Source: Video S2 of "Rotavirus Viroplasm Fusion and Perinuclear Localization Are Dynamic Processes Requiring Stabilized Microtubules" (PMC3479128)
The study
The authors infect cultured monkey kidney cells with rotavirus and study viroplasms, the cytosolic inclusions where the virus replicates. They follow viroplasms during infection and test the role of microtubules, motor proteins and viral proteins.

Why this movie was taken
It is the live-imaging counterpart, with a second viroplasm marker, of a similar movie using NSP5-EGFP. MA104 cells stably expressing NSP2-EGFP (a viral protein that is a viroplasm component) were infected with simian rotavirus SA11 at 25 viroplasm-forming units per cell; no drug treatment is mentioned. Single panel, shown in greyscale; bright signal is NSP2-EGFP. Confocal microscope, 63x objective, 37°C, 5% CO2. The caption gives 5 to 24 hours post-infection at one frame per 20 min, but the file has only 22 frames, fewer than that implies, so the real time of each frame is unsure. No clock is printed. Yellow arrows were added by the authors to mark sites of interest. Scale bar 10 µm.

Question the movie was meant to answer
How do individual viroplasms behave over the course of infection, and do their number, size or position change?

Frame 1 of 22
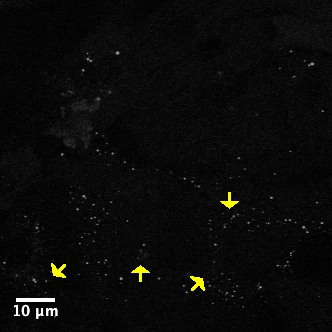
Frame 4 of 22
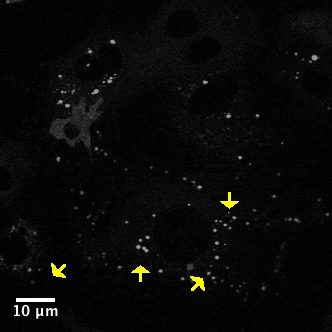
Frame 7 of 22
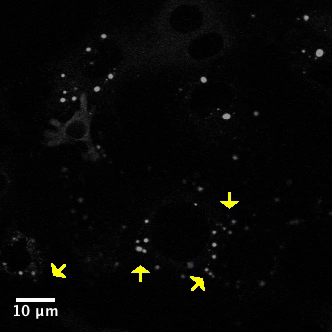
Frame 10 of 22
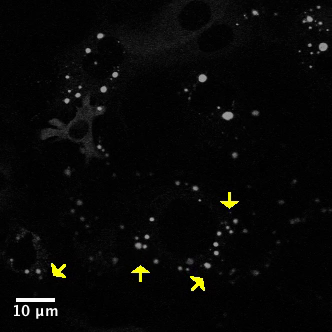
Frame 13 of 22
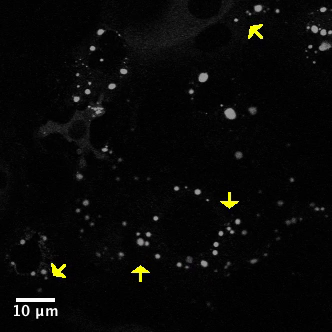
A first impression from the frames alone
Few starting viroplasms may produce giants, while many starting viroplasms stay small. Seen: in frames 1-3 only a few distinct puncta lie around the oval nucleus, whereas the large-nucleus cell has dozens. By frames 13-16 the first has two giants of around 3 µm and the second keeps many of about 1 µm. The giants enlarge with few visible mergers while the dispersed signal around them falls. Inference: each cell's NSP2/NSP5 supply may be divided among the available condensates, so initial seed number sets final size, with fusion secondary. Loss of number over time need not then be the main route to large size. The early optical plane may have missed seeds.

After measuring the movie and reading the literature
Two rotavirus factories grew large without visible mergers
In one infected cell two virus factories swelled to about 3 micrometres without a visible merger big enough to explain it, but the movies do not show that the number of starting factories sets their final size, and one cell in a companion movie speaks against that.

The proposed rule, that the number of starting viroplasms sets their final size, is not supported. Testing it properly needs whole-cell counts, which one focal plane cannot give. Across five cells here, early in-plane number has no clear relation to late median or maximum size, and summed volumes differ about tenfold. In one cell of Video S1 the first condensate reaches about 3.9 µm and then shrinks in-plane to 1.8 µm while the count rises from 0 to 24. Focus may add to that shrinkage, but new droplets clearly keep forming.

What survives is narrower. Rotavirus viroplasms are condensates rich in NSP2 and NSP5, and the source paper explains their growth by fusion. In one cell, two of two tracked giants grow from under 1 µm to 2.7 and 3.1 µm by frame 16. No neighbour big enough to supply a step vanishes into either. The same thresholding does see a merger marked by the authors in the adjacent cell, where two separate droplets become one of 20 px by frame 10. Mergers along the optical axis, or between unevenly spaced frames, remain possible.

The cytoplasmic haze around this cell fades, and a cell without viroplasms does not dim with it through frame 14. But the haze is almost spent by frame 8, when the giants hold 28% and 30% of their frame-16 volume. Most of the growth therefore comes later. I infer that newly made protein feeds it; no measurement here tests synthesis.

The contrast with the neighbour is real in bright objects but softened by sampling. The neighbour's count halves between frames 2 and 3 with a focus change, and the oval cell has 20-37 faint early spots. The neighbour also makes droplets of 2.3 to 2.8 µm. The giants dip in frame 15, and the upper one shrinks late.

Figure S2 shows the giants unmarked among boxed fusions; Figures 1 and S1 give only averages. The nearest paper, from 2010, left fusion and protein addition as open alternatives and found number and size rising together with dose. Later work found droplet size rising and then falling as new small ones form. The new part is a single live example of growth without a visible adequate merger. Frequent whole-cell stacks would settle it.

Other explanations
1. Focal sampling hid early seeds in the oval cell, about 50% as part of the count difference. For: neighbour's count halves between frames 2 and 3, no clear nuclei in frame 1, 20-37 faint spots in the oval cell. Against as the full explanation: bright objects differ severalfold in every frame. It does not explain the growth.
2. Fusion as main route (the authors' view), about 20% for these two giants. For: it occurs in this movie (box 7). Against: no adequate in-plane partner. Not excluded along z. A second pair in the large cell joins in frame 13 at threshold 60 and separates in frame 15, so apparent contact is threshold- and focus-dependent.
3. Ripening or absorption of tiny condensates, about 20%, overlapping with accretion. For: faint spots drop from 37 (frame 4) to 13 (frame 7). Against: most volume is added later, and focus changes.
4. Cell differences in viral dose, stage, size or reporter level, about 50% as a contributor to the contrast. For: roughly tenfold spread in summed volume and published dose effects. Not tested here.
5. Axial drift or saturation bloom, about 5% as whole cause. For: the dip in frame 15 and the plateau show both exist. Against: long-term growth of both giants far exceeds the dips.

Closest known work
PMC3009706, nearest (opened): fixed MA104 cells, strain RRV; number and size both rise with time and dose; says fusion and addition of new protein could not be told apart, and favours continual formation of small viroplasms. Same: growth by addition as an open alternative. Differs: population data, and number and size rise together, opposite to a simple trade-off. Left as new here: one live cell with two giants tracked without a visible adequate merger.
PMC8561643 (opened): viroplasms as NSP5/NSP2 condensates; number rises with NSP5 concentration; droplet size per cell first rises, then falls as new small ones form, much like the S1 cell. No seed-number rule in the passages read.
PMC10104779 (opened): nucleation, coalescence and continuous supply shape condensate sizes. Same physics, not viral.
PMC11125917 (opened): review; credits falling number to coalescence.
PMC13324165 (opened): NSP5 variants; nothing on this in passages retrieved.
PMC11392044 (abstract only): PIV5 inclusions become fewer and larger, presumed fusion.

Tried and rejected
Early number against late size over 5 cells: no support. Fixed total per cell: rejected, about tenfold spread, with approximate boxes for cells. Simple bleaching as cause of haze loss: not supported. Intensity budget: rejected because of the display plateau. S1 sizes printed in a check are discarded: they used a 24 px bar, while the bar is 39 px; the two S1 cells were not used in the correlation. The first box-4 and box-7 control in a check used wrong coordinates and found nothing; corrected in a check, where box 7 shows a merger. At box 4 two of four objects (11 and 17 px, frame 6) give way to 15 and 5 px in frame 7, not a clean control. Searches found no published seed-number rule.

